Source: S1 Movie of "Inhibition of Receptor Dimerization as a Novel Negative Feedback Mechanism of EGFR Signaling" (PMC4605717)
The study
The authors use raster image correlation spectroscopy (RICS), which derives diffusion coefficients from spatial correlations in raster-scanned confocal images, to follow the epidermal growth factor receptor (EGFR) in living CHO-K1 cells before and after adding its ligand, EGF.

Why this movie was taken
It shows the raw material for RICS and its processing, in the resting state before EGF (label "-EGF"). A CHO-K1 cell transiently expresses wild-type EGFR tagged with eGFP; the focus is on the basal plasma membrane. Three panels show the same region: original fluorescence frame (left), moving average of 10 consecutive frames (middle), and the image after moving average subtraction (right), a step applied before correlation analysis. Colour is a pseudo-colour intensity scale, 0 (dark blue) to 75 (red), shown far right. Pixel dwell time 20 µs, line time 6.26 ms, about 1.66 s per frame, 50 frames; the printed clock runs from -97.94 to -16.60 s. RICS scans were 256 × 256 pixels of 50 nm (about 12.8 µm wide), at about 25°C. No scale bar.

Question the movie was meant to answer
How is the eGFP-EGFR signal distributed at the basal membrane over time before EGF, and how do the original, averaged and subtracted images compare?

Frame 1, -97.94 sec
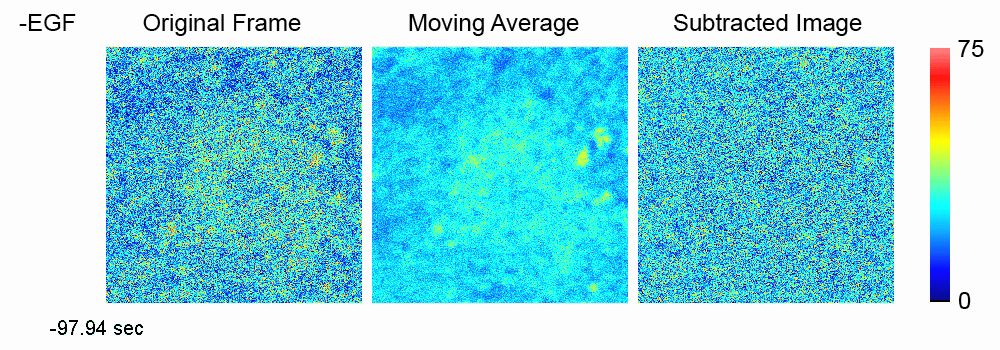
The basal membrane of this CHO-K1 cell is a fluid sheet in which eGFP-tagged EGFR diffuses while waiting for ligand. CHO cells have little or no EGFR of their own, so the transfected receptor is essentially the whole population. From other work, unliganded EGFR is mostly autoinhibited; estimates in CHO cells run from mainly monomers at low expression to about two thirds preformed dimers (PMC6650801). EGF opens the ectodomain, favours dimerisation, kinase activation and phosphorylation, and leads to clustering and endocytosis. Larger complexes, cytoskeletal tethering or trapping in endocytic sites should slow the receptor, and RICS is meant to detect that.

Before EGF, receptor covers the whole field. A single frame is dominated by photon noise, because each pixel collects few photons. The ten-frame average, about 16 s, pools scans from before and after the displayed one and shows a broad, uneven receptor layer, with less signal toward one edge, where there is less receptor or the membrane lies slightly out of focus. A few puncta, roughly 0.5 to 1 µm across, stay put long enough to survive averaging. They could be receptor clusters, coated pits, vesicles just above the membrane or membrane folds; eGFP alone cannot say which.

Subtraction removes both the gradient and the puncta, leaving a nearly uniform grain. Mobile receptors contribute to that grain along with noise, and only the spatial correlation can separate them.

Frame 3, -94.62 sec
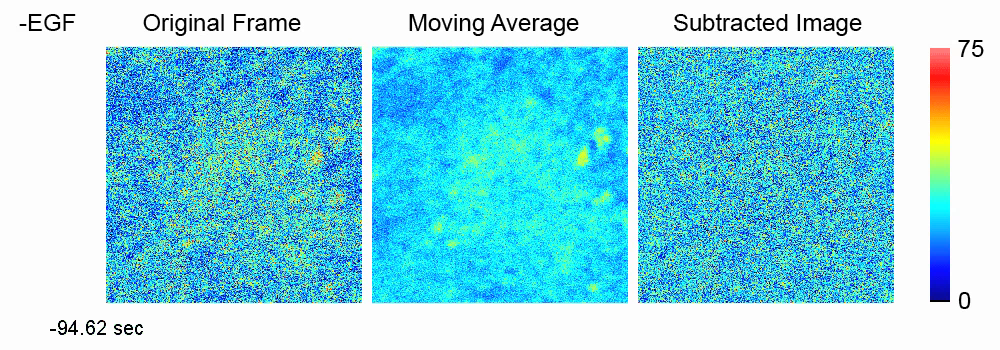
The resting receptor layer holds steady over these 3.3 s, with no overall loss of receptor from the basal membrane. Successive ten-frame averages share most of their frames, so the better evidence is in the single frames, where the brightest punctum near the receptor-poor patch reappears at the same site each time.

In other CHO cells, unliganded eGFP-EGFR diffuses at about 0.1 µm²/s (PMC6650801), with estimates elsewhere up to a few times that, so a free receptor would wander about 1 to 2 µm in this time. A punctum that stays put therefore probably holds receptor in a slow or trapped state, or marks a fixed site whose receptors keep exchanging.

Two weaker puncta just over 1 µm apart, across the field, change in opposite directions. One weakens from the first to the last single frame; the other is barely above background in the first two and stands out in the third, and its average rises too. This may be the start of a gain of receptor at that second site, though one bright scan could be flicker. One vesicle hopping between them is unlikely, because both sites are present in the average throughout.

The subtracted grain is redrawn in every frame without retaining the puncta, as expected for noise plus mobile receptor.

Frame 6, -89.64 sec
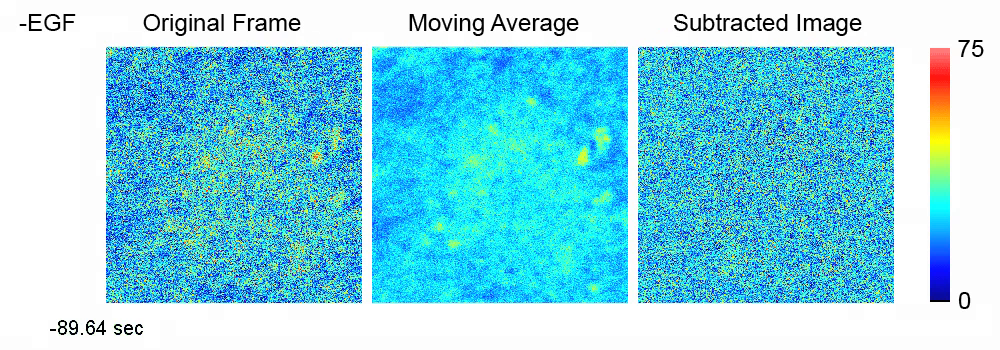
The resting receptor layer is still close to steady state, but the cell gains a small receptor-rich site. Over these 5 s a punctum near mid-field, between 4 and 5 µm from the brightest one, rises from background within about one scan and holds in the next, and its average strengthens. The second of the two weak puncta across the field also keeps the receptor it showed at the end of the last interval. Neither gain shows a sideways track, so local retention from the surrounding layer, or a vesicle or fold settling into focus, is likelier than a travelling cluster. The whole layer changes by only about 1%, so neither bleaching nor internalisation is visibly draining it.

The brightest punctum and its neighbour beside the receptor-poor patch keep their positions, and the brighter one is recognisable in every single frame. It has now held for about 8 s, long enough for a freely diffusing receptor to wander roughly 2 to 3 µm, so retention or continuous exchange at a fixed site looks more likely than a chance crowd of free receptors. Clathrin-coated pits in other cells last about a minute on average (PMC2731173), so a pit, a docked vesicle and a membrane fold all remain possible.

The subtracted image still keeps none of the long-lived sites, as expected if they are effectively immobile over the averaging window.

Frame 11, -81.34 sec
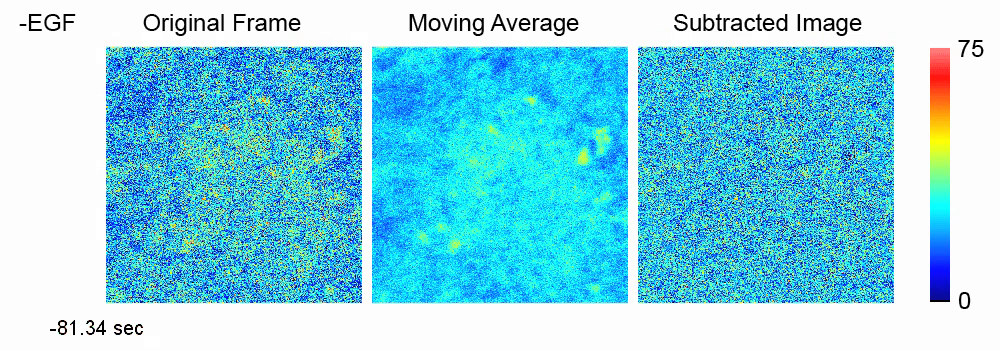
The resting membrane keeps its broad receptor layer while its small receptor-rich sites rearrange. A new punctum fills about 1 µm from the nearer of the two weak puncta across the field, on the side toward the field edge; it is above background in every scan of this interval and becomes distinct in the average. The second weak punctum and one about 3.7 µm from the brightest also strengthen, while a diffuse mid-field spot thins. These gains occur in place, which fits slow local trapping and exchange of receptor without EGF, although vesicles or folds shifting into focus would look the same.

The brightest punctum beside the receptor-poor patch holds its signal through four of the five scans and then drops by almost half in the last, without moving. The subtracted image has a small dip there, as expected when a site falls below its own ten-scan mean. So subtraction does not hide these sites completely: it cancels only what stays constant over the averaging window. Its irregular neighbour does not drop with it, so bleaching is unlikely. Receptor may be dispersing, or a pit, vesicle or fold may be leaving the focal plane, but one weak frame cannot show loss or endocytosis.

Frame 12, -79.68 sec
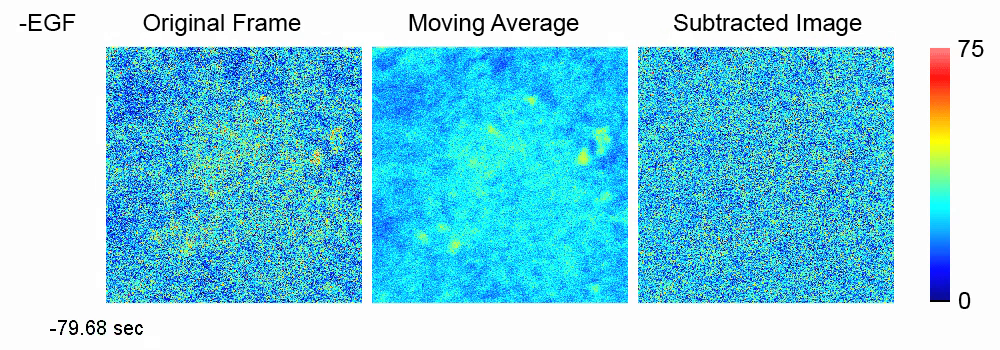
The receptor-rich site that dropped in the last scan is bright again within one 1.66 s frame, so the cell has kept it. In the single frame the punctum beside the receptor-poor patch again stands out clearly, at the same place, and it has stayed prominent in the average throughout. The recovery argues against a completed endocytic event, since a vesicle that had pinched off and left would not be expected to return to the same spot.

The dip may be photon noise, a small axial movement of a vesicle or fold, or brief exchange of receptor. At typical EGFR mobility, diffusion could bring receptors across such a small site in under a second, but retaining them there would still need some trap.

The surrounding receptor layer is otherwise unchanged, still in its resting state.

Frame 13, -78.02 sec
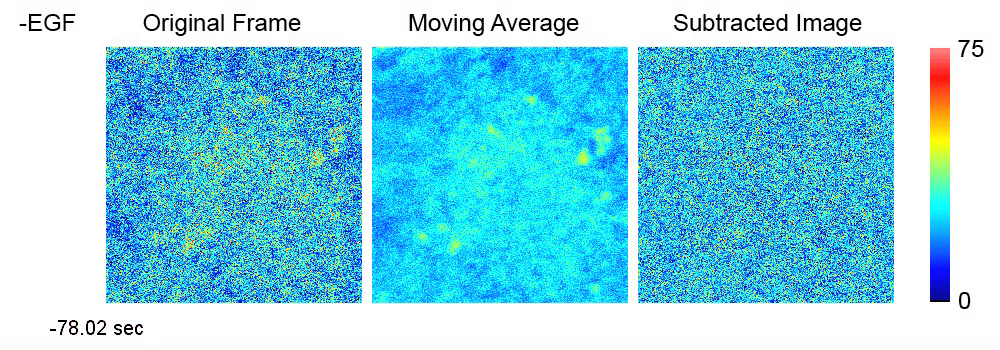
The resting receptor layer does not visibly change over this single 1.66 s scan. The brightest punctum beside the receptor-poor patch looks weaker and more diffuse in the new single frame, but it keeps its place and stays prominent in the average. This supports reading its earlier dip as flicker around a retained site, and neither swing counts as receptor leaving or arriving.

The subtracted grain is completely redrawn, with no feature carried over. Photon noise alone would do this, but mobile receptor should also lose its pattern in this time. At about 0.2 µm²/s, a receptor would cross a typical confocal spot, roughly 0.25 µm in radius, in about 0.1 s. That spans a dozen or so scan lines but is far shorter than a frame. Receptor motion should therefore be encoded between neighbouring lines within each scan, where RICS looks for it, and cannot be followed by eye from frame to frame.

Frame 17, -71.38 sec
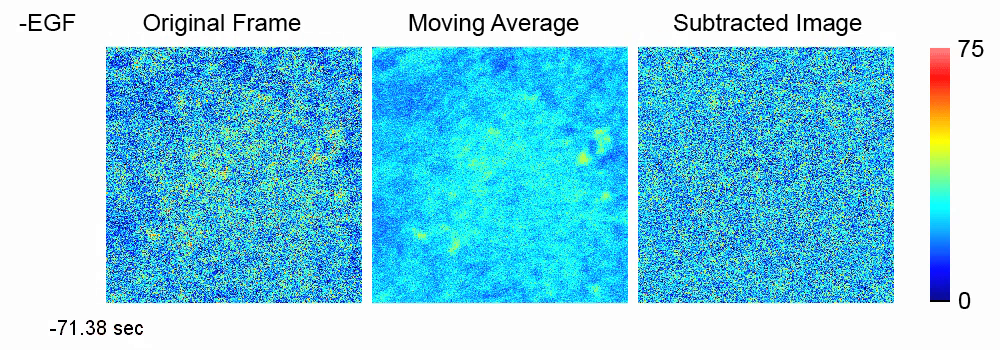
The resting membrane is redistributing eGFP-EGFR among its sites while the layer as a whole dims slightly. The compact punctum beside the receptor-poor patch averages more than a quarter less excess signal than at the start, without moving. Its irregular neighbour keeps its level, so bleaching or whole-field defocus alone is unlikely to explain the loss; receptor leaving the site, or that one structure rising out of focus, would.

Across the field, the first of the two original weak puncta falls to background in most single scans. The punctum that filled about 1 µm outside it stays bright and lengthens toward the field edge. The pair of sites there now is this newer one and the remaining original, about 1.8 µm apart.

An isolated punctum about 4 µm from the compact one also fades in the average. Single scans still show it until the last, where it weakens, so its loss may be fairly abrupt and only smoothed by an average that pools scans on both sides of this one. Receptor may have dispersed from a temporary trap, or a vesicle or pit may have left focus. Unliganded EGFR is known to internalise slowly in other cells, but fading alone cannot show endocytosis.

The whole layer is now about 7% dimmer than at the start, too small a change to remove a site; slow bleaching or focus drift could each cause it.

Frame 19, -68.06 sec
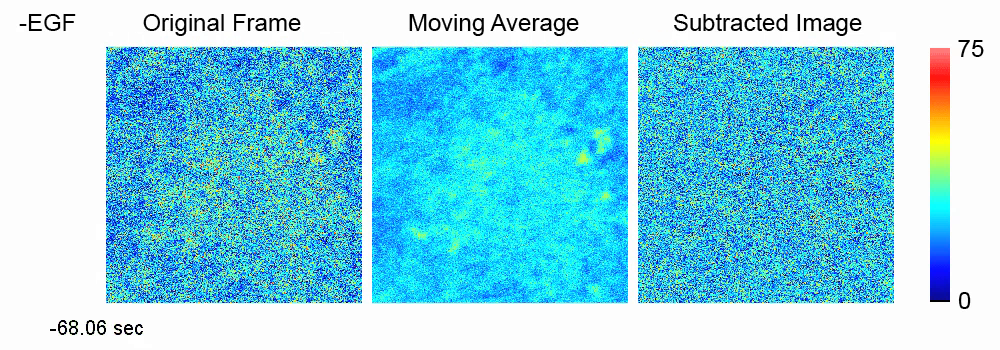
The resting membrane keeps its main receptor-rich sites while a second small one thins out. This punctum, between 4 and 5 µm from the compact one and nearer the middle of the field, fades into the surrounding receptor layer over two successive averages, and in the last single scan it is close to background, with no sideways track. The small site that faded earlier has not returned and is now near background in single scans too.

Over two frames only two scans enter the ten-frame average and two drop out, so the average alone cannot time the fade; with the weak last scan, receptor is probably leaving about now. The site held receptor for roughly 20 s or more. Small sites on this membrane therefore probably hold receptor only for a while, as transient traps or crowding would, though vesicles or pits shifting in focus would look the same.

The compact punctum stays fixed but clearly dimmer than at the start; its scan-to-scan swings here are within noise. Its irregular neighbour and the pair across the field hold, so general bleaching or defocus remains unlikely as the cause of the local losses.

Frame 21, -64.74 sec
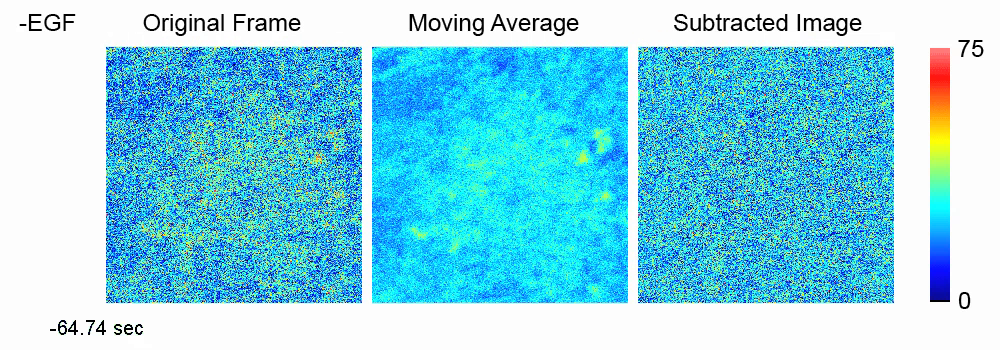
The resting membrane keeps both its receptor layer and its receptor-rich sites over these 3.3 s, with no clear gain or loss of receptor at any site. The two sites flanking the receptor-poor patch vary independently: in the middle scan the larger, irregular one stands out, while in the last scan the compact one about 1 µm away is the brighter. Both barely change in the averages. A focus drift or tilt of the whole membrane should have moved such close neighbours together, so the flicker is more likely local, from photon noise, receptor exchange, or small movements of separate vesicles or folds.

Each scan also samples a site of 0.5 to 1 µm for only about 0.06 to 0.13 s, so one weak or strong scan is a snapshot, not a measure of how much receptor the site holds over time.

The two small sites that faded earlier have not clearly returned.

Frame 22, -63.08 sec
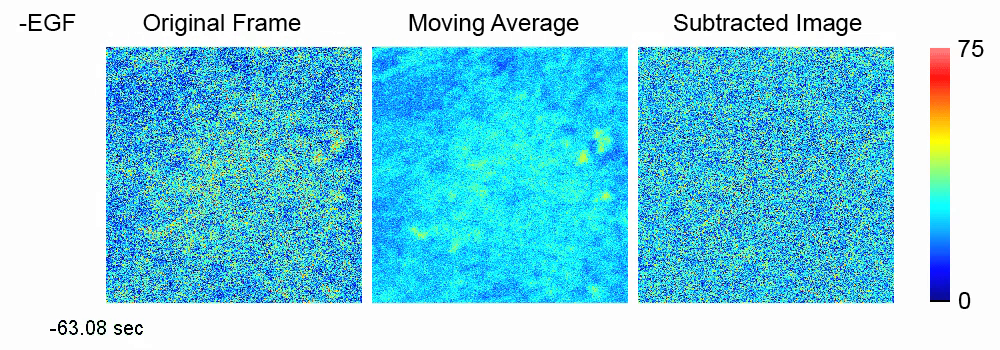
The resting receptor layer does not visibly change over this one scan, and no site clearly gains or loses eGFP-EGFR. Beside the receptor-poor patch, the larger irregular site stands out again while its compact neighbour weakens. Their order has reversed in 1.66 s with both averages almost unchanged, which supports local flicker around two retained sites over net transfer of receptor between them.

These sites have now held their places for about 35 s, in which a free receptor would wander roughly 4 to 6 µm, so trapping or continuous exchange at fixed structures remains the likelier explanation. That age still does not exclude coated pits, which in other cells can last this long or longer, and probably longer still at 25°C than at 37°C.

The subtracted grain is redrawn without an obvious imprint of either site, so any imbalance there is too small to see above photon noise.

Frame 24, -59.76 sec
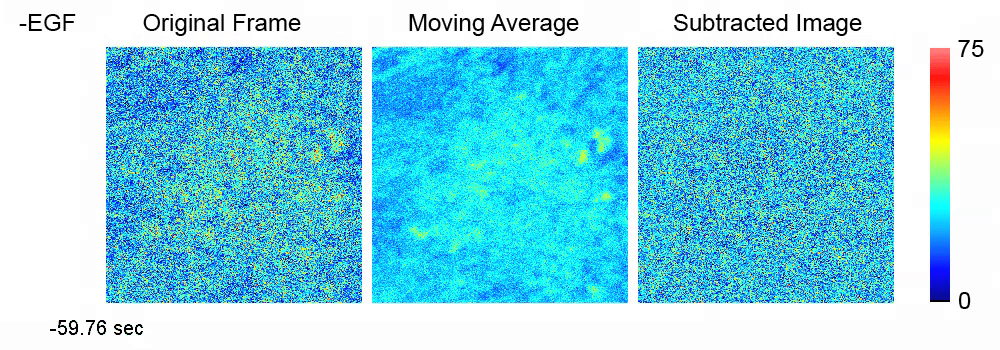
The resting membrane keeps its receptor layer and its receptor-rich sites over these 3.3 s, with no lasting gain or loss of eGFP-EGFR. In the middle scan, the compact punctum beside the receptor-poor patch and another fixed punctum about 2 µm away flare together, and both weaken one scan later without moving. Their averages barely change.

Two sites brightening in one scan tempers my earlier view that the flicker is purely local. A slight focus shift could lift several structures at once, although the larger irregular site does not brighten to match, and coincidental photon noise is also possible. The scan reached the two puncta about a quarter of a second apart, so exchange of receptor between them is an unlikely cause: at typical EGFR mobility, crossing 2 µm would take several seconds.

The pair across the field persists, perhaps slightly fainter in the averages, but too little to call receptor loss.

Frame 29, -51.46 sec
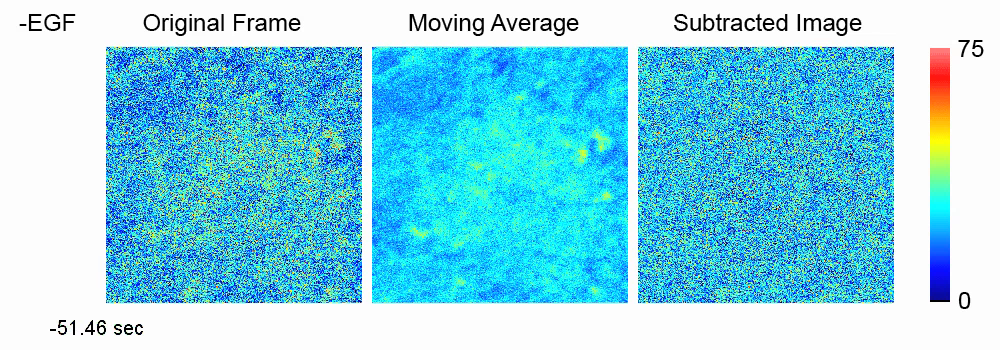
The resting membrane keeps its receptor layer and main receptor-rich sites, while a few small sites seem to gain eGFP-EGFR. In the averages, a small punctum emerges near the field edge, about 3 µm from the persistent pair, and others near mid-field sharpen, one close to where a small site faded earlier. They strengthen in place, with no visible sideways track, and stand out poorly in single scans.

Half of the ten-scan window has been replaced, so this is better evidence than a one-scan swing, though a few bright scans could still contribute. If real, these gains fit the transient traps or crowding suggested earlier, with sites filling as well as emptying before EGF. A vesicle settling into focus from above would look the same.

The sites beside the receptor-poor patch and the pair persist, and the pair's slight fading has not continued. The subtracted grain shows no clear trace of the gains, probably because each is small against noise in any one scan.

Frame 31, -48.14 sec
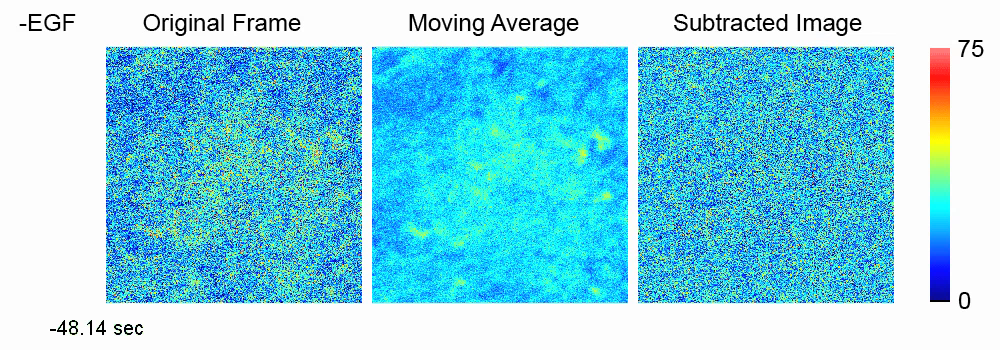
The resting membrane keeps its receptor layer and main receptor-rich sites over these 3.3 s, while one small mid-field site appears to gain eGFP-EGFR. In the averages this punctum, between 4 and 5 µm from the compact one beside the receptor-poor patch, sharpens within about 0.2 µm of where a small site emptied some 20 s earlier, though it does not stand out clearly in single scans. With only two of ten scans replaced, the gain is tentative. If real, refilling of the same place points to a fixed trap or structure beneath the membrane better than to arrival of a moving cluster, although a vesicle rising or settling into focus remains possible.

The small sites that emerged in the last interval are still present, but overlapping windows make this only weak support that they are real.

The compact punctum is recognisable in all three scans but holds only about 60% of the excess signal it averaged at the start, whereas its irregular neighbour has lost almost none. So over about 50 s, in which a free receptor would wander roughly 4.5 to 8 µm, this site has outlived the small ones while losing receptor or moving partly out of focus.

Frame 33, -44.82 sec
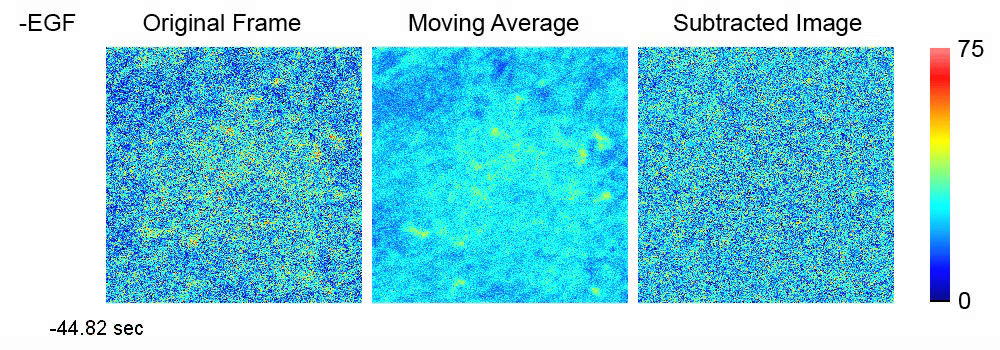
The resting membrane keeps its receptor layer and long-lived receptor-rich sites, and one small mid-field site now has better evidence of holding extra eGFP-EGFR. This punctum, about 4.5 µm from the compact one beside the receptor-poor patch, strengthens in the averages, rises above background in the middle scan and stands out clearly in the last. A neighbouring site about 2 µm away also becomes clearer in single scans while its average stays level, so nothing suggests that one site fills at the expense of the other.

That last scan also sharpens several other fixed sites, including the compact one beside the receptor-poor patch and one near the pair. They were scanned over about 0.7 s, too far apart for receptor exchange to coordinate them. A slight focus shift is therefore possible, as is coincidental noise, and it could account for some of the mid-field gain. The mid-field site was already brighter one scan earlier, however, when the compact site was not. The overall receptor layer does not brighten visibly, so the resting state itself is unchanged.

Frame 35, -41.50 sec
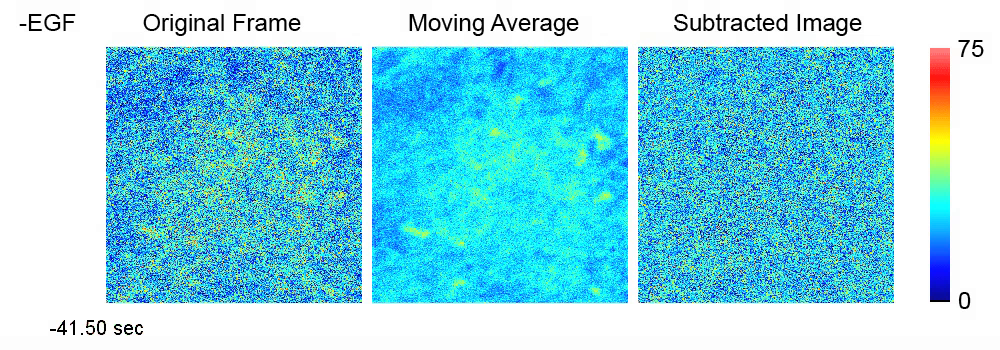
The resting membrane keeps its receptor layer and long-lived receptor-rich sites over these 3.3 s, and the mid-field punctum now looks retained. It is recognisable in all three single scans, though weaker in the last, and its average holds or rises slightly. It therefore persists beyond the one scan that sharpened several sites, so focus or noise in that scan alone cannot explain it. Both sites beside the receptor-poor patch are weaker again by the last scan, without moving, so their sharpening was transient and not receptor recruitment.

Across the field, the outer member of the pair, the site that filled in early on and lengthened, now looks like one continuous bar about 1.4 µm long in the averages. Its end toward the field edge has brightened while its inner end keeps its signal; the other member of the pair stays separate, about 2 µm away. A single coated pit, typically 0.1 to 0.2 µm across, should blur to a compact spot, so a membrane fold, a tubule growing outward or a row of adjacent pits or clusters is more likely here. Noise in overlapping averages could affect one step, but the outward lengthening has continued over many averages.

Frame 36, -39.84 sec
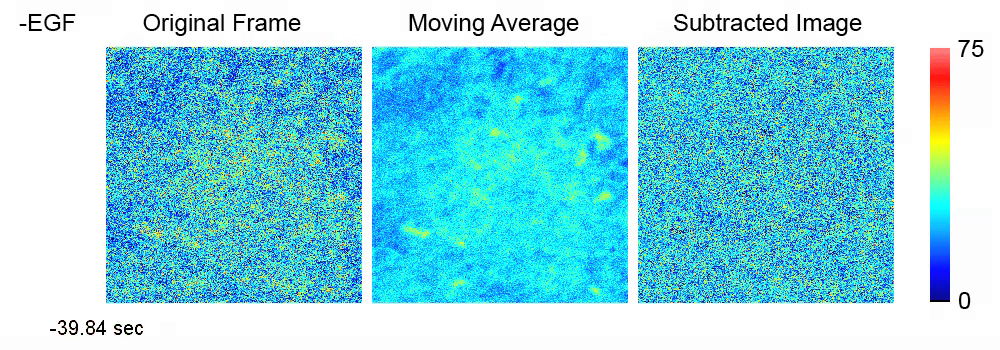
The resting membrane keeps its receptor-rich sites, and the signal from the whole receptor layer steps up by about 3% in this one scan. That is the largest scan-to-scan change so far. Receptor could not arrive across the field that fast by diffusion, so a slight focus or excitation change is the likely cause.

The mid-field punctum about 4.5 µm from the compact one does not share the rise. It no longer stands out in the single frame, while its average still shows it clearly. The brightest punctum gave a similar dip earlier and recovered within one scan, so this is not yet evidence that receptor has left. Photon noise, a small axial shift of the structure or brief depletion of retained receptor could each cause it, and the shortfall is too small to be read safely in the subtracted grain.

The outer site across the field still averages to a bar, and its position remains recognisable in the single scan. That supports an extended structure, such as a fold, tubule or row of clusters, although nine of the ten averaged scans are shared with the last window.

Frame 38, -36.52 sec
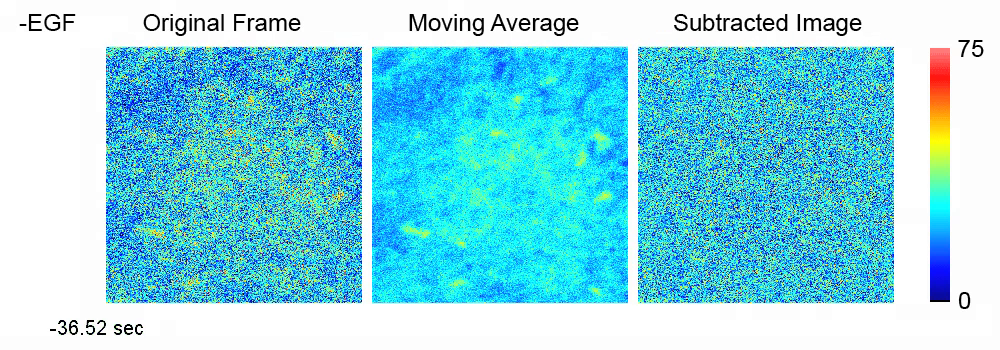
The resting membrane keeps its receptor layer and long-lived receptor-rich sites, and the mid-field punctum has recovered. It is still faint in the middle scan but stands out better at the same place in the last, so its dip was flicker around a retained site, and its average falls only slightly.

A neighbour about 2 µm away and the bar across the field also sharpen in that last scan, while the compact punctum stays weak. A slight focus shift or tilt could explain part of this, so the recovery is not evidence of new receptor recruitment.

The bar now shows much of its length in a single scan. The laser crosses it in under 0.1 s, so it is unlikely to be one compact vesicle moving back and forth and blurred by averaging. This strengthens the case for an extended structure, probably a fold, tubule or row of clusters. It is not rigidly fixed, since its centre of signal has moved a few tenths of a micrometre toward the field edge since it first appeared.

